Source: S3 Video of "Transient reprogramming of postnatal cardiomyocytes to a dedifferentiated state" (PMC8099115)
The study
The authors deliver the reprogramming factors Oct3/4, Sox2, Klf4 and c-Myc (OSKM) to primary cardiomyocytes from 2-day-old rats, using a non-integrating adenovirus (Ad-CMV-MKOS), and examine how cell identity, morphology, behaviour and cell cycle activity respond. An empty adenovirus (Ad-CMV-Null) is the control for viral infection itself.

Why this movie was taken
It is the control at day 10 post transduction, to be compared with an OSKM-treated culture of the same day. Cultures of each kind were also filmed at days 3 and 20. The cells here received Ad-CMV-Null only. They are presumably the rat cells (the caption does not give the species; some other experiments used mouse cells). The cultures are enriched for cardiomyocytes (over 80% at transduction) but contain some non-myocytes. Single panel, transmitted light with a phase-contrast appearance, no fluorescent marker; Olympus IX83 inverted microscope, 20x objective. No clock or scale bar is visible in the frames supplied; frame interval and playback speed are not stated.

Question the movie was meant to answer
What do control-vector cells look like at day 10, and is there any contractile activity in the culture; if so, where and with what rhythm?

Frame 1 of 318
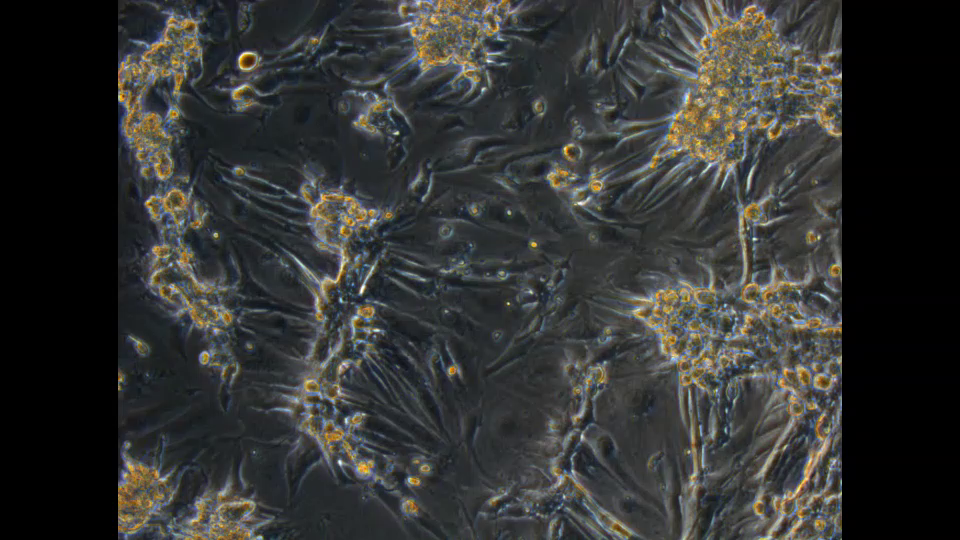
By day 10 with the empty vector, this culture has drawn itself into compact, multilayered cell clusters joined by cords, over a thin layer of flat, spread cells. The clusters are probably where most cardiomyocytes sit: their rounded, refractile cells are piled too thickly to resolve singly. The elongated cells fanning out from the cluster edges are probably mostly fibroblasts, the usual non-myocytes of neonatal heart preparations, but without a marker they could include stretched myocytes. Their radial alignment, and the straight cord bridging two large neighbouring clusters, suggest that the clusters pull on their surroundings. Isolated bright, round cells may be dying or loosely attached.

In neonatal cardiomyocytes generally, spontaneous depolarisation opens L-type calcium channels, calcium release from the sarcoplasmic reticulum makes sarcomeres shorten, and calcium reuptake lets them relax. Gap junctions pass the excitation on, so connected cells can beat together. Ad-CMV-Null carries no OSKM, so this culture tests whether ten days in culture plus viral infection leaves that machinery working, the baseline for judging reprogrammed cells. A single frame cannot show beating. The test is whether clusters shorten and recoil repeatedly, and whether cord-linked clusters do so in step, which would suggest electrical coupling, although a cord can also tug a passive neighbour.

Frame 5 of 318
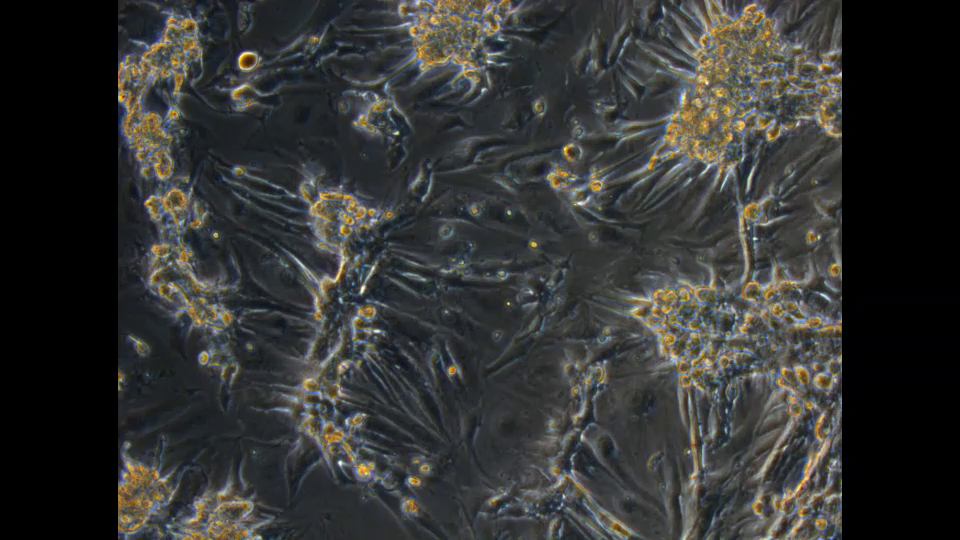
The culture relaxes, as if a contraction was already under way when filming began. Between frames 1 and 5 the outer left flank of the upper cord-linked cluster spreads outward by roughly a sixth of a rounded cell's diameter. The lower cluster's pointed end moves outward about as far, the cells at the cord's foot move back toward the upper cluster, and the cord becomes bowed. The central and left-hand clusters spread too, by less, while isolated round cells and the flat layer hold still, so the dish has not shifted.

Outward movement at the edges of several separate clusters fits myocytes taking calcium back up while stretched anchoring cells and matrix pull each mass back to shape. The clusters in the lower left corner do the opposite and draw inward, so they are either late in the same beat or following a beat of their own. One step cannot establish a rhythm, but activity already looks spread across the field.

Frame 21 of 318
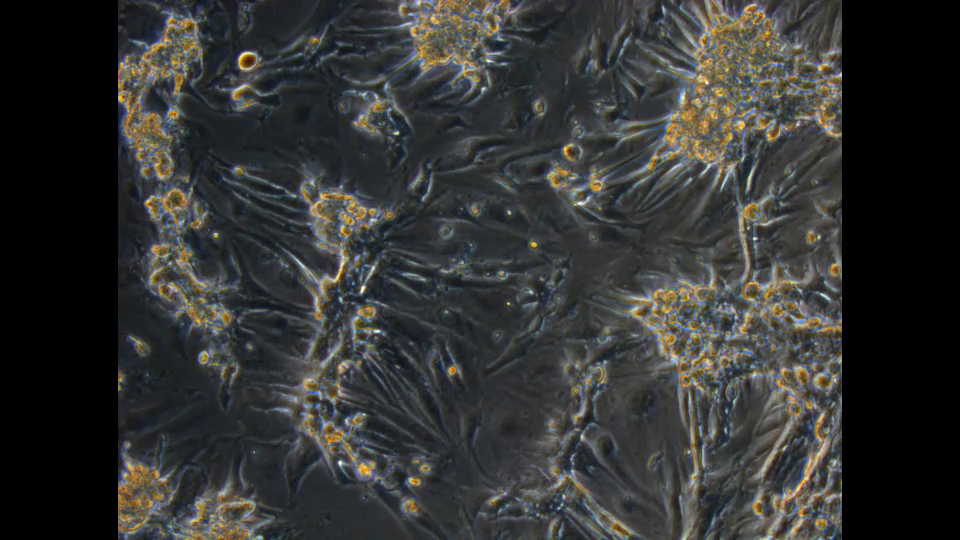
Most of the culture rests between beats, but the cluster at the top edge of the view, lying between the left-hand and upper clusters, beats on its own. Its margins draw inward at frame 11, spread again by frame 14, and draw inward once more at frame 21. Meanwhile the cord-linked pair, the central chain and the left-hand cluster keep their relaxed shapes, and the cord stays bowed. The clusters in the lower left corner have finished relaxing by about frame 11.

The top-edge cluster therefore contains myocytes that fire without the rest of the visible culture following. Probably its excitation fails to reach the other clusters at these moments, perhaps because the thin layer between them conducts poorly or has not recovered. It could equally be an independent pacemaker with no working connection. The resting clusters are not shown to be electrically silent, since neither calcium nor voltage is reported, but their quiet after frame 5 looks like a pause between beats.

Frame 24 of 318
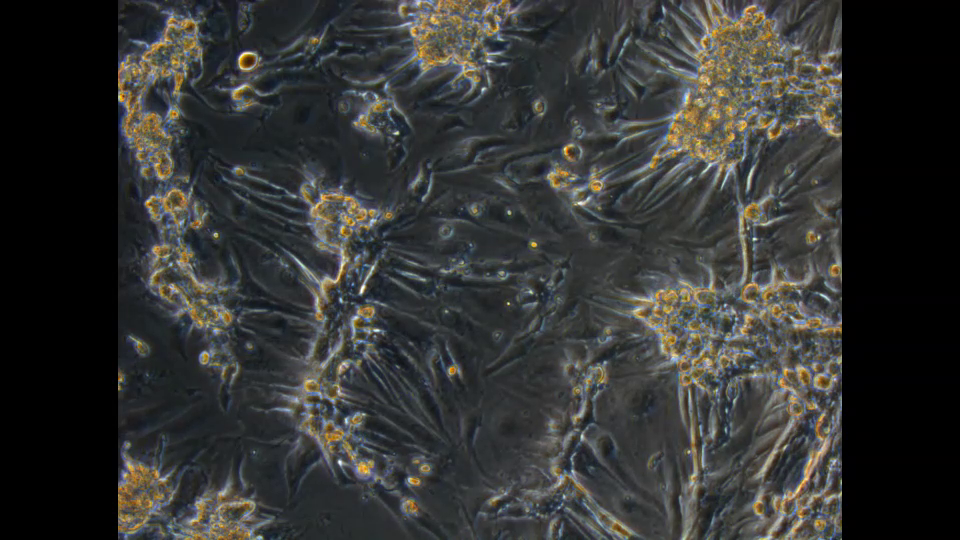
Almost the whole culture now contracts together. Within one new image, at frame 24, the upper cord-linked cluster's left flank draws inward by roughly a sixth of a cell diameter, the lower cluster's pointed end is pulled in as far, and the cells at the cord's foot move away from the upper cluster. The central chain and the left-hand cluster tighten toward their own centres in the same step, with smaller strokes. The round cell partway along the cord barely moves because the cord is pulled from both ends, its upper end rising as its foot descends.

Probably calcium-triggered sarcomere shortening compacts each mass. Opposite pulls at the two ends show that both linked clusters shorten actively, so neither is merely tugged. Simultaneous contraction across still ground favours excitation spreading through the layer between clusters. In other cultures, fibroblasts can link separate cardiomyocytes electrically (PMC3123623). The top-edge cluster had already contracted at frame 21, just ahead of the rest, and may have led this beat. The lower left corner clusters have not moved yet.

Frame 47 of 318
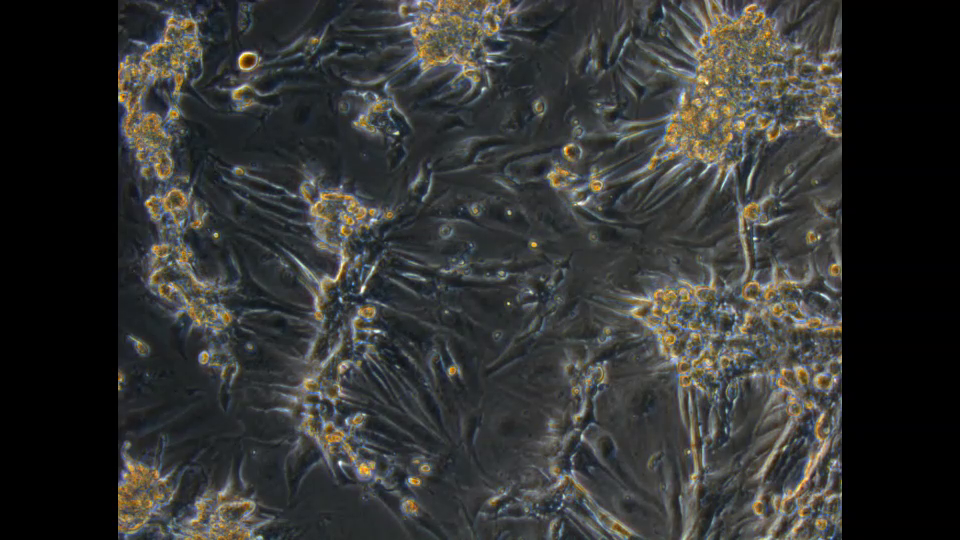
The culture relaxes from its shared contraction, so this was a reversible twitch. The cord-linked, central and left-hand clusters hold their shortened shape through about frame 30, then release nearly completely by frame 31 and rest by frame 34, with the cord bowed again. Calcium reuptake and elastic recoil of the stretched cells and matrix probably drive the return.

The clusters in the lower left corner contract one image later than the rest, by frame 27, and are relaxed again by about frame 37. That delay suggests excitation reaches them last, by a slow or roundabout path, although they could also be slower to shorten. The top-edge cluster, having relaxed by frame 31, contracts alone at frame 37 and again at frame 47 while the rest of the field stays at rest. It has now beaten at about frames 11, 21, 37 and 47, so it fires more often than the others and probably not every impulse from it gets through.

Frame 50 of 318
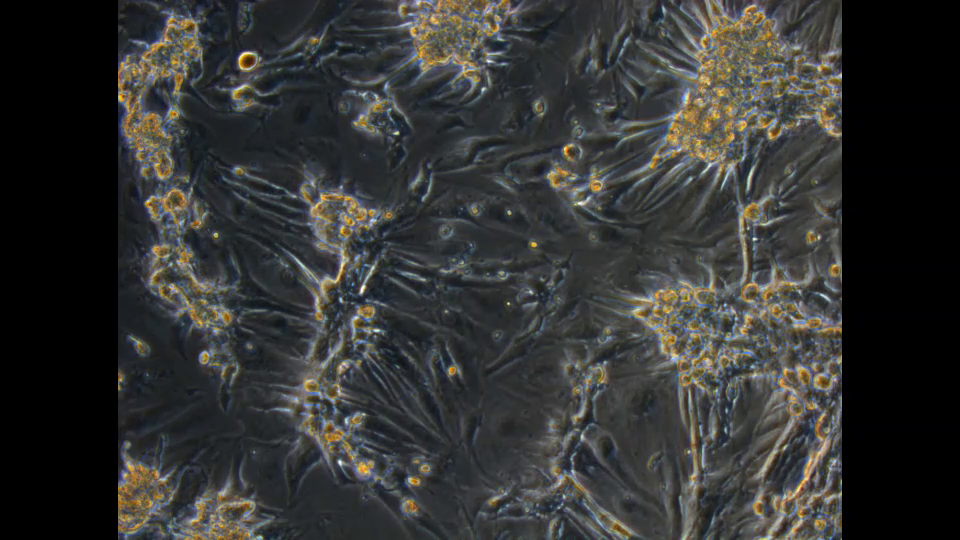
The culture contracts together again, at frame 50, repeating the earlier beat in the same places and directions. The upper cluster's left flank and the lower cluster's pointed end both draw inward, the cells at the cord's foot move away from the upper cluster, and the cord straightens. The central chain and left-hand cluster tighten in the same step. The round cell on the cord stays nearly fixed.

Repetition after full recoil establishes true beating, probably through another round of calcium entry, release and sarcomere shortening. The beats are about 26 frames apart, which fits the relaxation seen at frame 5 as the end of a beat one period earlier. The image renews only about every third frame and the frame interval is unknown, so this is not a rate.

The top-edge cluster again contracted just before the rest, at frame 47, as it had at frame 21. It may therefore drive the field, or lie nearer the pacemaker, with only alternate contractions being followed. The lower left corner clusters are not yet moving.

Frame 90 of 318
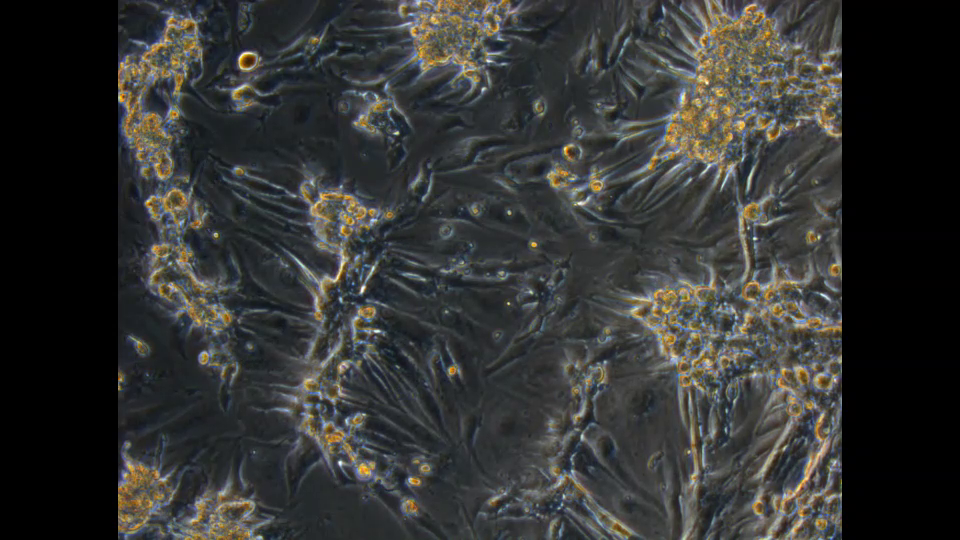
The culture completes its second beat and runs through a third, keeping a steady rhythm. The main clusters hold their contraction through about frame 56 and are relaxed by frame 60. They contract again at frame 76, are fully shortened at frame 79, and are back at rest by about frame 86. This beat is as strong as the earlier ones in the cord-linked, central and left-hand clusters alike, and its 26-frame interval repeats the last. The lower left corner clusters follow each beat about one image late.

The top-edge cluster contracts at frames 63, 73 and 89. The contraction at 73 leads the field's third beat by about three frames, as at frames 21 and 47, while those at 63 and 89 are not followed. Two contractions there for each one elsewhere look like two-to-one conduction: the path between probably has not recovered when every second impulse arrives. Two separate pacemakers locked in a two-to-one ratio would look similar. By frame 90 the rest of the field is relaxed.

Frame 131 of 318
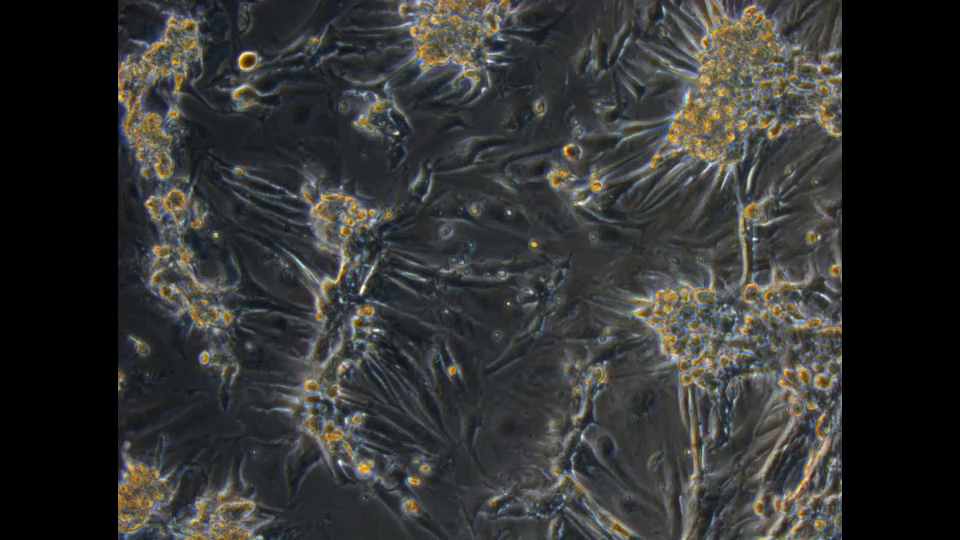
The culture beats twice more at its steady pace, with contraction under way at frame 102 and full at 105, and again full at frame 131. The cord-linked, central and left-hand clusters all relax by about frame 112 between them. Beats have now come every 26 to 27 frames five times in a row, so the rhythm is regular.

Frame 102 catches the beat as it rises. The upper cluster has covered about three fifths of its stroke, the lower and central clusters about half, and the left-hand clusters less than a third. The lower left corner clusters follow only by frames 105 to 108. That order suggests excitation enters near the upper cluster's side and spreads toward the left, though differences in how fast each mass shortens could contribute.

The top-edge cluster contracts just before each beat, at frames 99 and 125, and alone at frame 118. Probably it leads, with every second impulse blocked on the way out, but a pacemaker outside the view could drive both.

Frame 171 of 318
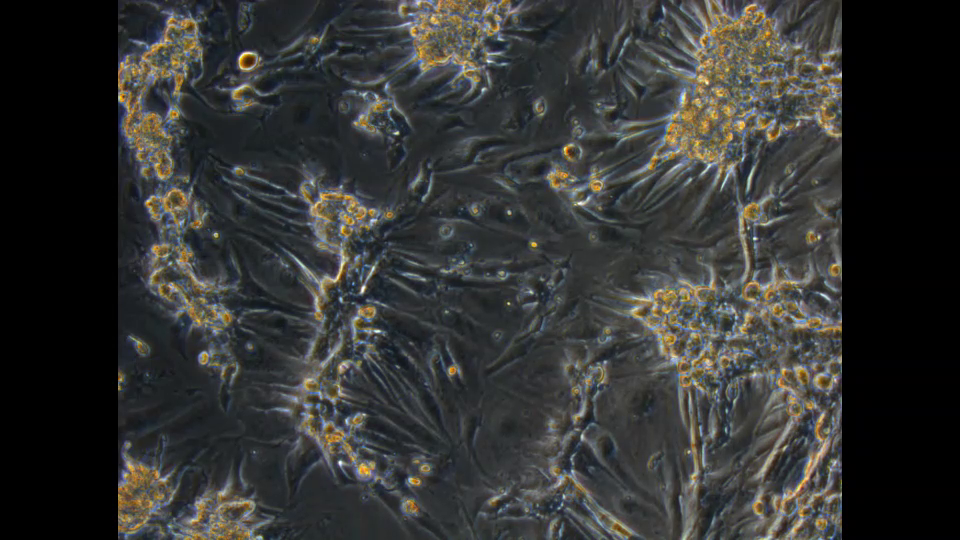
The culture's rhythm changes: after relaxing by frame 138 the main clusters beat again at frame 144 and at frames 157 to 160, only about 13 to 16 frames apart instead of 26 or 27. Both are full-sized contractions in the cord-linked, central and left-hand clusters, and both relax completely, by frames 154 and 167, so the myocytes still complete relaxation at the shorter interval.

The top-edge cluster has not sped up. It contracts at frames 141 and 154, each about three frames before the field, and I see no further contraction of its own between them. The field now follows every one of its beats instead of every second. The simplest reading is that two-to-one block has given way to one-to-one conduction, although the cause of the change is not visible.

The lower left corner clusters, which had followed every beat, contract at frame 134, miss the beat at 144, and respond again by frame 163. Probably their own path cannot recover in the shorter interval.

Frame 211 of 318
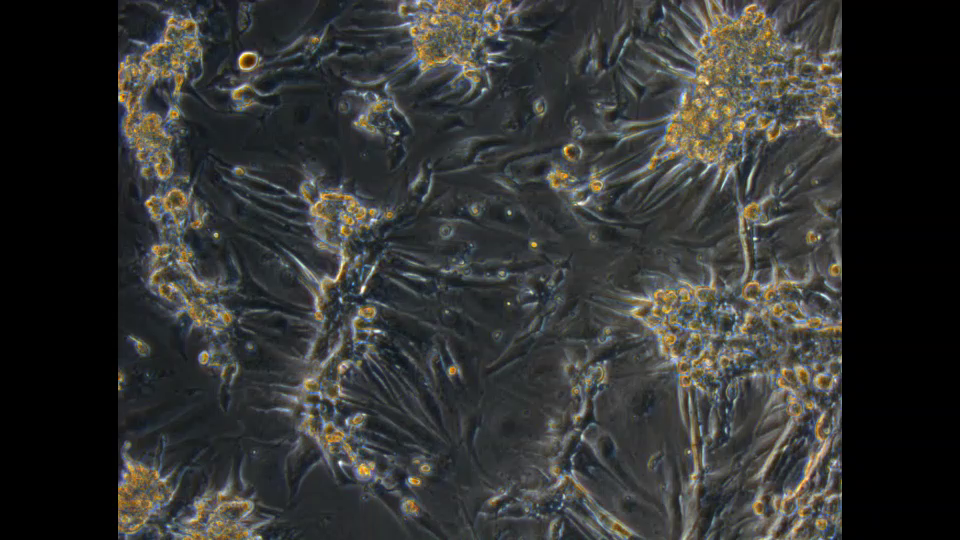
The culture keeps its faster pace, with three beats at about frames 176, 189 and 202. In each, the cord-linked, central and left-hand clusters contract together by nearly their usual amount and then relax, the last by frame 209. The gaps of about 13 to 16 frames confirm that the faster pace is sustained.

The top-edge cluster contracts about one image before each beat, near frames 173, 186 and 196 to 199, with no extra contractions, so conduction from it, or from a pacemaker near it, now looks one to one. At frame 199 the upper cluster has begun to draw inward while the lower, central and left-hand clusters are still at rest, which again suggests the upper cluster is reached first.

The lower left corner clusters respond to the beats at 176 and 202 but not to the one at 189. They are still contracted at frame 211, after every other cluster has relaxed, because they start later and release slowly. Intermittent block on their path, probably from incomplete recovery, would explain the missed beat.

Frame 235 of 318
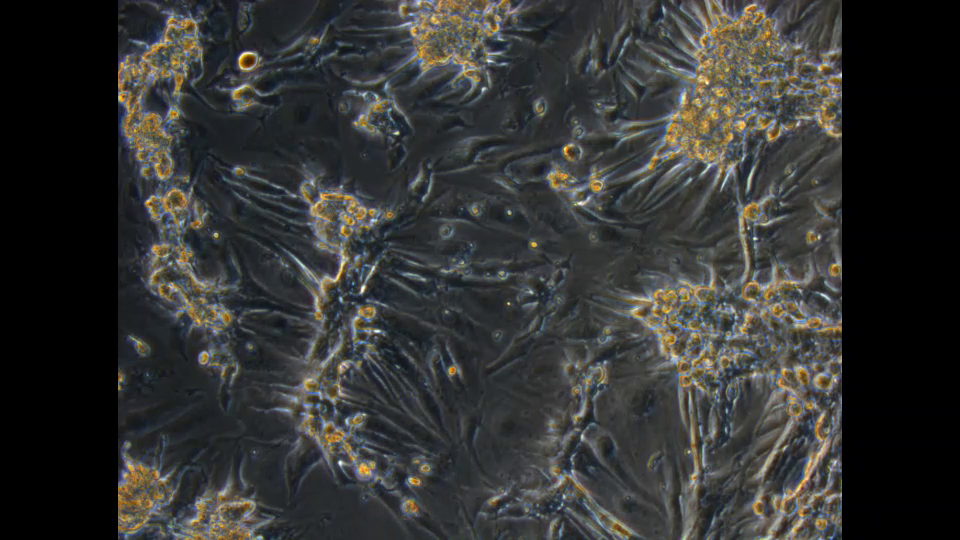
The culture beats once in this interval, at frame 219, and then returns to rest. The cord-linked, central and left-hand clusters contract together, stay shortened through about frame 224 and are released by frame 225 to 228. The gap from the previous beat is about 17 frames, so the rhythm remains faster than at the start but is not perfectly even.

The top-edge cluster contracts just before this beat, at frame 215, and again at frame 232, holding that contraction at frame 235. On the earlier pattern another field-wide beat is about to follow. At frame 235 the upper cluster's flank has barely begun to move, by about a tenth of its stroke, so the field is at the end of its pause.

The lower left corner clusters finish relaxing by about frame 215 and do not respond at 219. Because their own contraction had ended only a few frames earlier, their myocytes or the cells leading to them were probably still refractory.

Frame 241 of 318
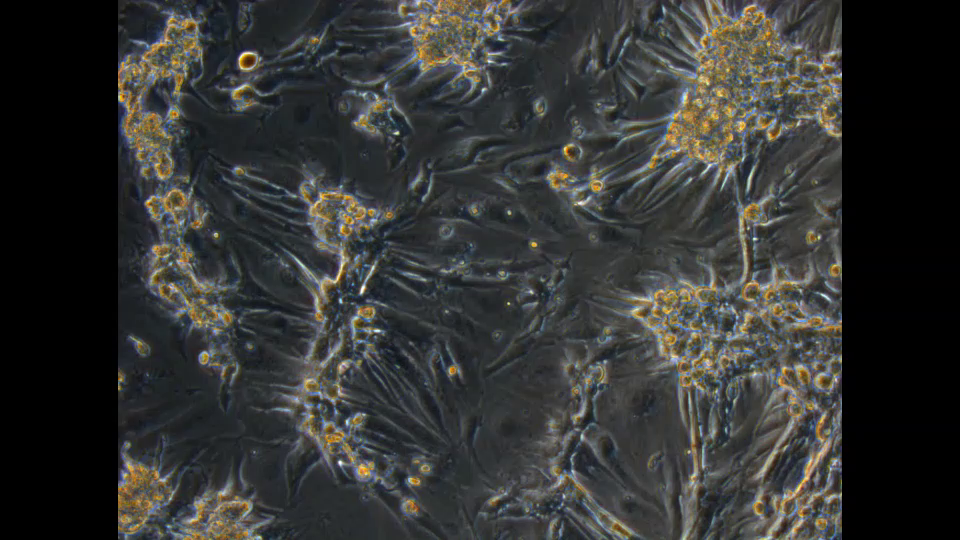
The culture beats again, reaching full contraction at frame 238, about 19 frames after the last beat. The upper cluster's left flank and the lower cluster's pointed end draw inward, the cells at the cord's foot move away from the upper cluster, the cord straightens, and the central and left-hand clusters tighten in step. The stroke is as large as in neighbouring beats. The round cell on the cord stays nearly fixed because the two clusters pull the cord from opposite ends.

By frame 241 release is well advanced, more so in the lower cluster, with about a quarter to a third of its stroke left, than in the upper, with somewhat under half. Calcium reuptake may be faster in the lower cluster, or its contraction briefer. The central clusters are close to rest, while the left-hand cluster is still shortened. The lower left corner clusters, which missed the previous beat, now contract, one image after the others. The top-edge cluster, already contracted at frames 232 and 235, is nearly relaxed.

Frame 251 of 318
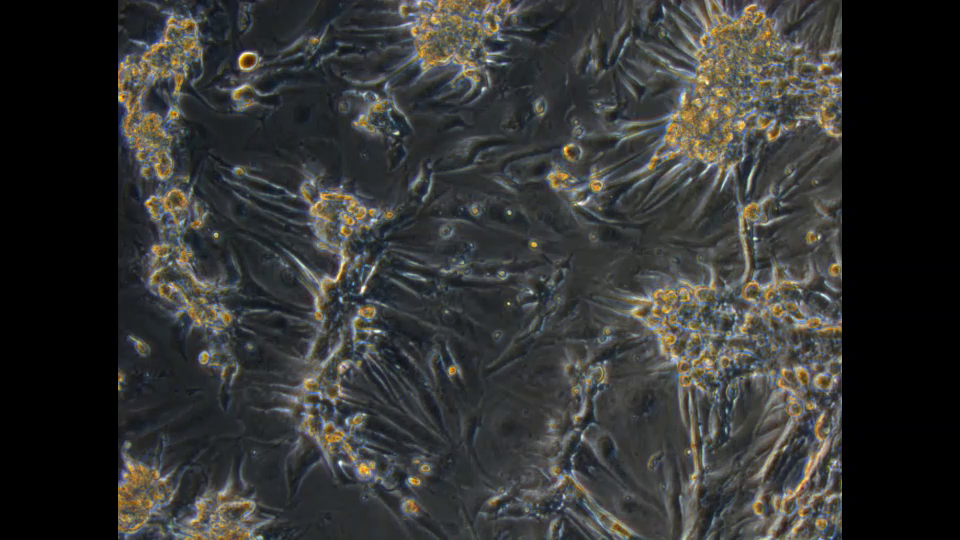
The culture finishes relaxing, then pauses. By frame 244 the cord-linked, central and left-hand clusters have returned to their resting shapes and the cord is bowed again, and they stay there through frame 251. The twitch of frame 238 was therefore over within about six frames, leaving relaxed myocytes for most of the roughly 17-frame cycle, probably with calcium reuptake and elastic recoil complete.

The lower left corner clusters lag behind. They are still about three quarters contracted at frame 244, partly so at 248, and relaxed by 251. Starting late and releasing slowly, they remain shortened through much of the pause, so an early next impulse may find them unready.

The top-edge cluster rests at frames 244 and 248 and contracts again at frame 251, ahead of any movement elsewhere. In the earlier beats such a contraction came about three frames before the rest of the field, so this cluster, or a pacemaker near it, has probably just started the next cycle.

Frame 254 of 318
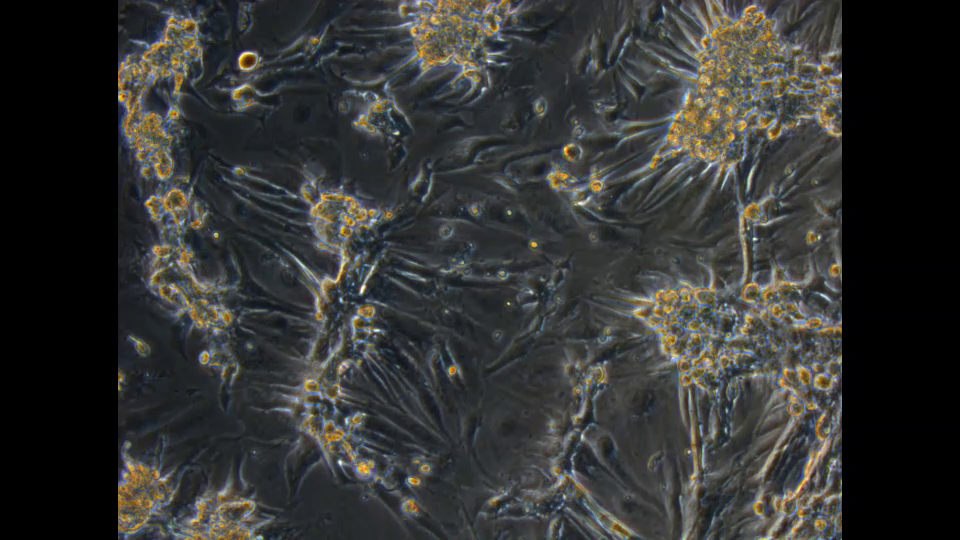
The culture contracts again, about three frames after the top-edge cluster did, as in the earlier beats. At frame 253 the field is still at rest. At frame 254 the upper cluster's left flank and the lower cluster's pointed end draw inward, the cells at the cord's foot move away from the upper cluster, and the cord straightens. The central and left-hand clusters tighten in the same step, while the round cell on the cord and the isolated cells hold still. Such rapid, widespread shortening fits a propagated impulse triggering calcium release in each cluster.

The beat comes about 16 frames after the last, within the range of 13 to 19 that has held since frame 131, so it is not premature. Its stroke equals that of the beat at frame 238. The lower left corner clusters do not move, having only just relaxed from their previous contraction. If they miss this beat altogether, incomplete recovery would be the likely reason.

